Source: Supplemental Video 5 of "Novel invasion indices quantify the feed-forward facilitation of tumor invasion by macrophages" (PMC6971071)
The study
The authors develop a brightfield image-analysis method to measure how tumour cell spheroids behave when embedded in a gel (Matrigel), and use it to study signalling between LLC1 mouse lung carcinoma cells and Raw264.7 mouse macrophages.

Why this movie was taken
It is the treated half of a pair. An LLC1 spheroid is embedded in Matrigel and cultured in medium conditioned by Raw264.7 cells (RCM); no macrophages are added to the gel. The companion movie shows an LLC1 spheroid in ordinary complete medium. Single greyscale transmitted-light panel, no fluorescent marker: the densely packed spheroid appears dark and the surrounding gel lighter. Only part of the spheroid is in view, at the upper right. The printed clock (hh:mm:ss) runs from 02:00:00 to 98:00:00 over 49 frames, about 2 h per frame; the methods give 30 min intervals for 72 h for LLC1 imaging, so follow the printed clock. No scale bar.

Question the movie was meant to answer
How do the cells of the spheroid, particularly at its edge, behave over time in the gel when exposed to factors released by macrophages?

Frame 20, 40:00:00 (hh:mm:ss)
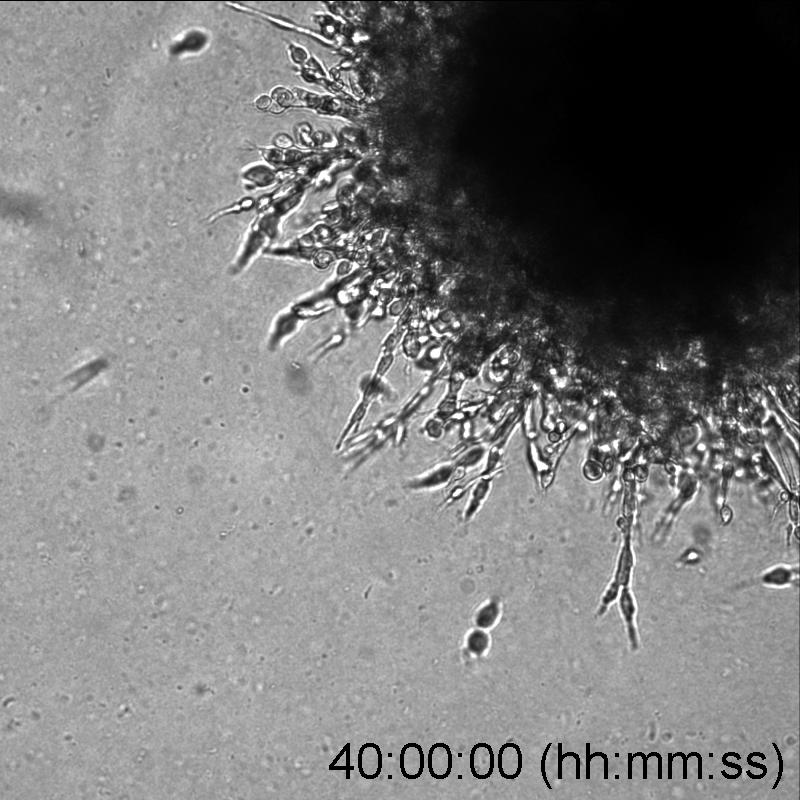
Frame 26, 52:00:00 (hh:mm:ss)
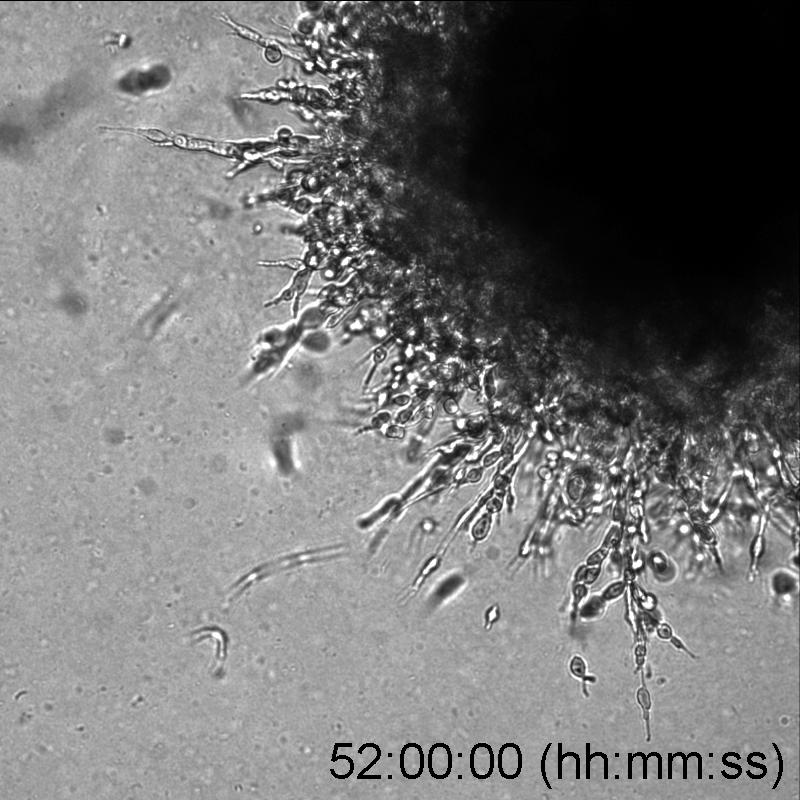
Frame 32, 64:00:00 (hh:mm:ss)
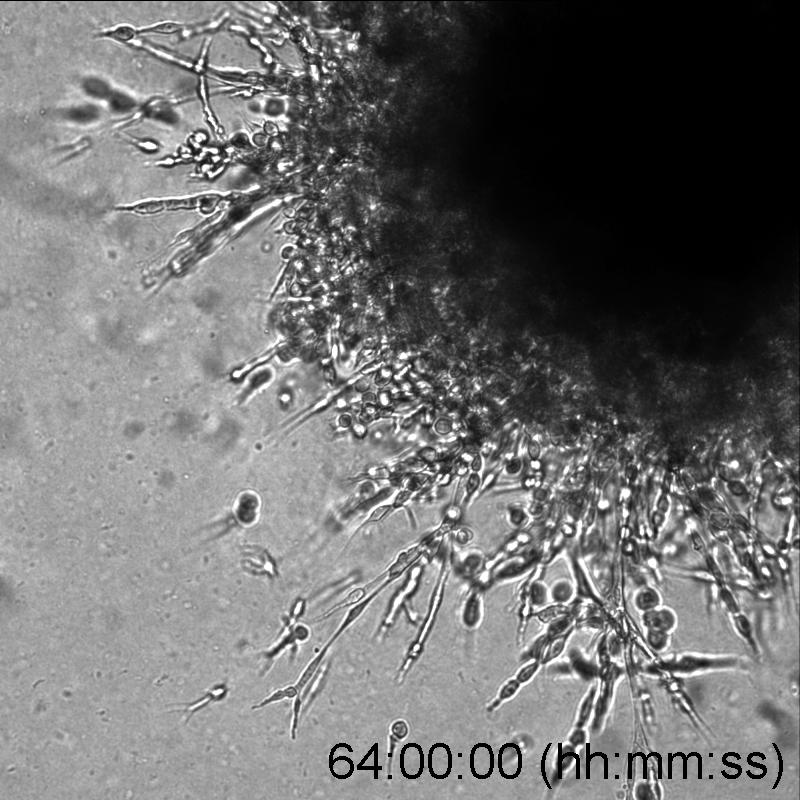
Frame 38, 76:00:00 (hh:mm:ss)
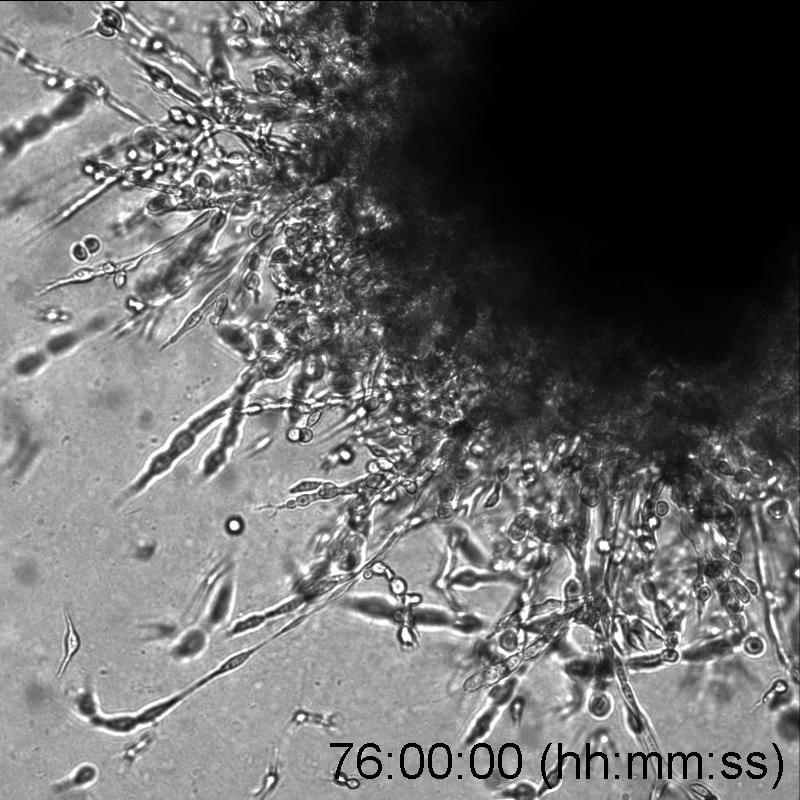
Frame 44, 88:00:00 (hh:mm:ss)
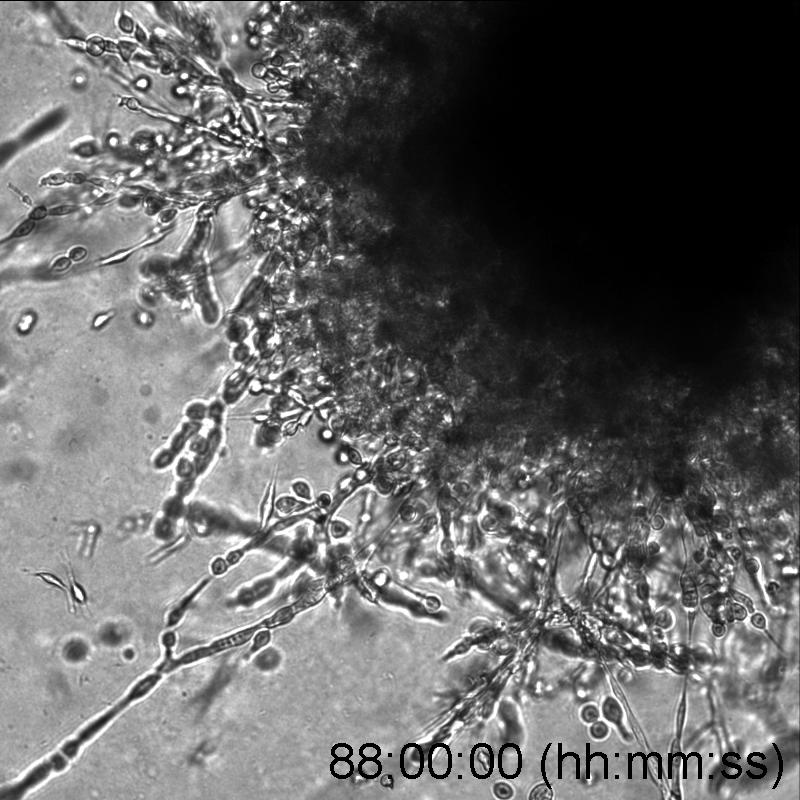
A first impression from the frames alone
The longest collective trunk forms along a line already occupied by solitary cells. Seen: slender solitary cells lie well ahead of the lower-left rim at 48-64 h. By 66-70 h a strand from the rim extends along nearly the same line and meets cells there, and this corridor becomes the persistent trunk of 80-98 h. Known: invading cells can leave proteolysed or aligned matrix tracks that others follow. Inference: solitary cells may act as scouts whose tracks guide later collective invasion, so single-cell escape and strand invasion would be two steps of one process. Guidance by secreted cues, gel flaws or coincidence remain possible.

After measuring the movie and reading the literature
Lone tumour cells precede part of a strand
In one tumour spheroid, the inner part of the longest invading strand grew over gel that lone cells had already crossed, but its outer part ran mostly over ground they had not visited, and nothing here shows that the lone cells steered it.

The tests that would show guidance (matrix staining, depth, removing a lone cell, other spheroids) cannot be run on these movies, and I did not track every lone cell. What follows is one corridor in one spheroid.

A mouse lung carcinoma spheroid in macrophage-conditioned medium sends single cells and multicellular strands into Matrigel. The first reader proposed that the longest strand forms along a line lone cells had already taken.

Supplemental Video 6 shows the same corridor every 15 minutes. I saw three contacts. A lone cell that had moved back meets the strand tip by about 57.5 h on its clock; a second is reached at about 63.5 h. The strand then turns away from at least one lone cell, which is not followed. At about 73 h a cell parts from the strand's own fork and is met at about 78 h, after which the trunk is continuous.

The gel itself moves towards the spheroid, so paths were compared in a frame that follows the gel; its step-to-step residual is about zero away from cells, although direct correlation with the first frame is lost. Early lone cells had crossed 80% of the inner trunk but 8% of the outer trunk. Small rotations cut the inner value to 31-48% and most larger ones to 0-23%, but two gave about 50%; small shifts change it to 60-91% without a sharp centre. Of inner pixels, 41% were visited and then empty for an hour or more before the strand came, without a rotation control. The shed cell alone had covered 16% of the outer trunk, near zero on rotation beyond +2 degrees. Over the whole field there is no clear excess, and the farthest early-visited ground was seldom covered.

So lone cells preceded the inner trunk, and the outer trunk mostly crossed new ground with a shed cell ahead. Faint lines join separated cells and one is refilled after a break; they may be tracks or fine cell processes. Cause is untested, and shared radial outgrowth remains a strong rival. Video 7 shows lone cells that strands do not follow; the control makes no long strands.

The paper reports detached cells moving in channels; the figures I viewed do not test paths. Leader tracks used by followers are known in mixed spheroids; merging protrusions with inward gel motion are reported; one strand study does not analyse reattachment. I rate this a new case of a known kind.

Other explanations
1. Shared radial direction, lone cells being early members of the same stream (30%). For: no field-wide excess; overlap not sharply centred under shifts. Against: inner overlap falls within 2-4 degrees, in a corridor chosen afterwards.
2. Cell-cell attraction or tethers (10%; may act with the above). For: lone cell and tip approached each other; a thin line joined separating cells. Against: a line was refilled after the break, though a fine process cannot be excluded.
3. Projection of different depths (3%). Single focal plane; lone cells and tip are sharp together and join.
4. Gel flaw (2%). None seen before cells arrive; brightfield could miss it.

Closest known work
Nearest opened: PMC9343607 (passages): invasive 4T1 cells make microtracks in collagen I that non-invasive 67NR cells fill. Same: followers in leaders' tracks. Differs: two cell types, collagen. Left as new here: only the time-lapse example, in one cell line in Matrigel, of lone cells ahead being met and one shed tip cell being caught.
PMC13768457 (opened, passages): MDA-MB-231 spheroids in basement-membrane gel; protrusions extend, retract, merge and fork, and gel moves inwards. Lone scouts not described in the passages read.
PMC12410839 (opened, passages): cells breaking from strands in microchannels; reattachment not analysed.
PMC8375131 (abstract only): fibroblast tracks followed by epithelial cancer cells.
PMC6971071 (source, passages): channels and detached cells, no path test.

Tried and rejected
Template matching of Video 6 to the main movie failed (a check printed nothing). Fixed image coordinates rejected because the gel moves. First overlap test (0.50 at 0, 0.66 at +2 degrees) mixed in fragments and side branches; replaced by a check. Whole trunk on the early lone-cell line: rejected (8% outer). Outer trunk laid along the shed cell's path: weakened, from 53% with fragments to 16% for the cell alone. Field-wide scouting: no excess. Rotation is a weak null: limited angles (outer trunk only -14 to +2), uneven cell density, one corridor. Not possible here: matrix staining, z-stacks, removal of cells, independent spheroids. Not done: tracking every lone cell.

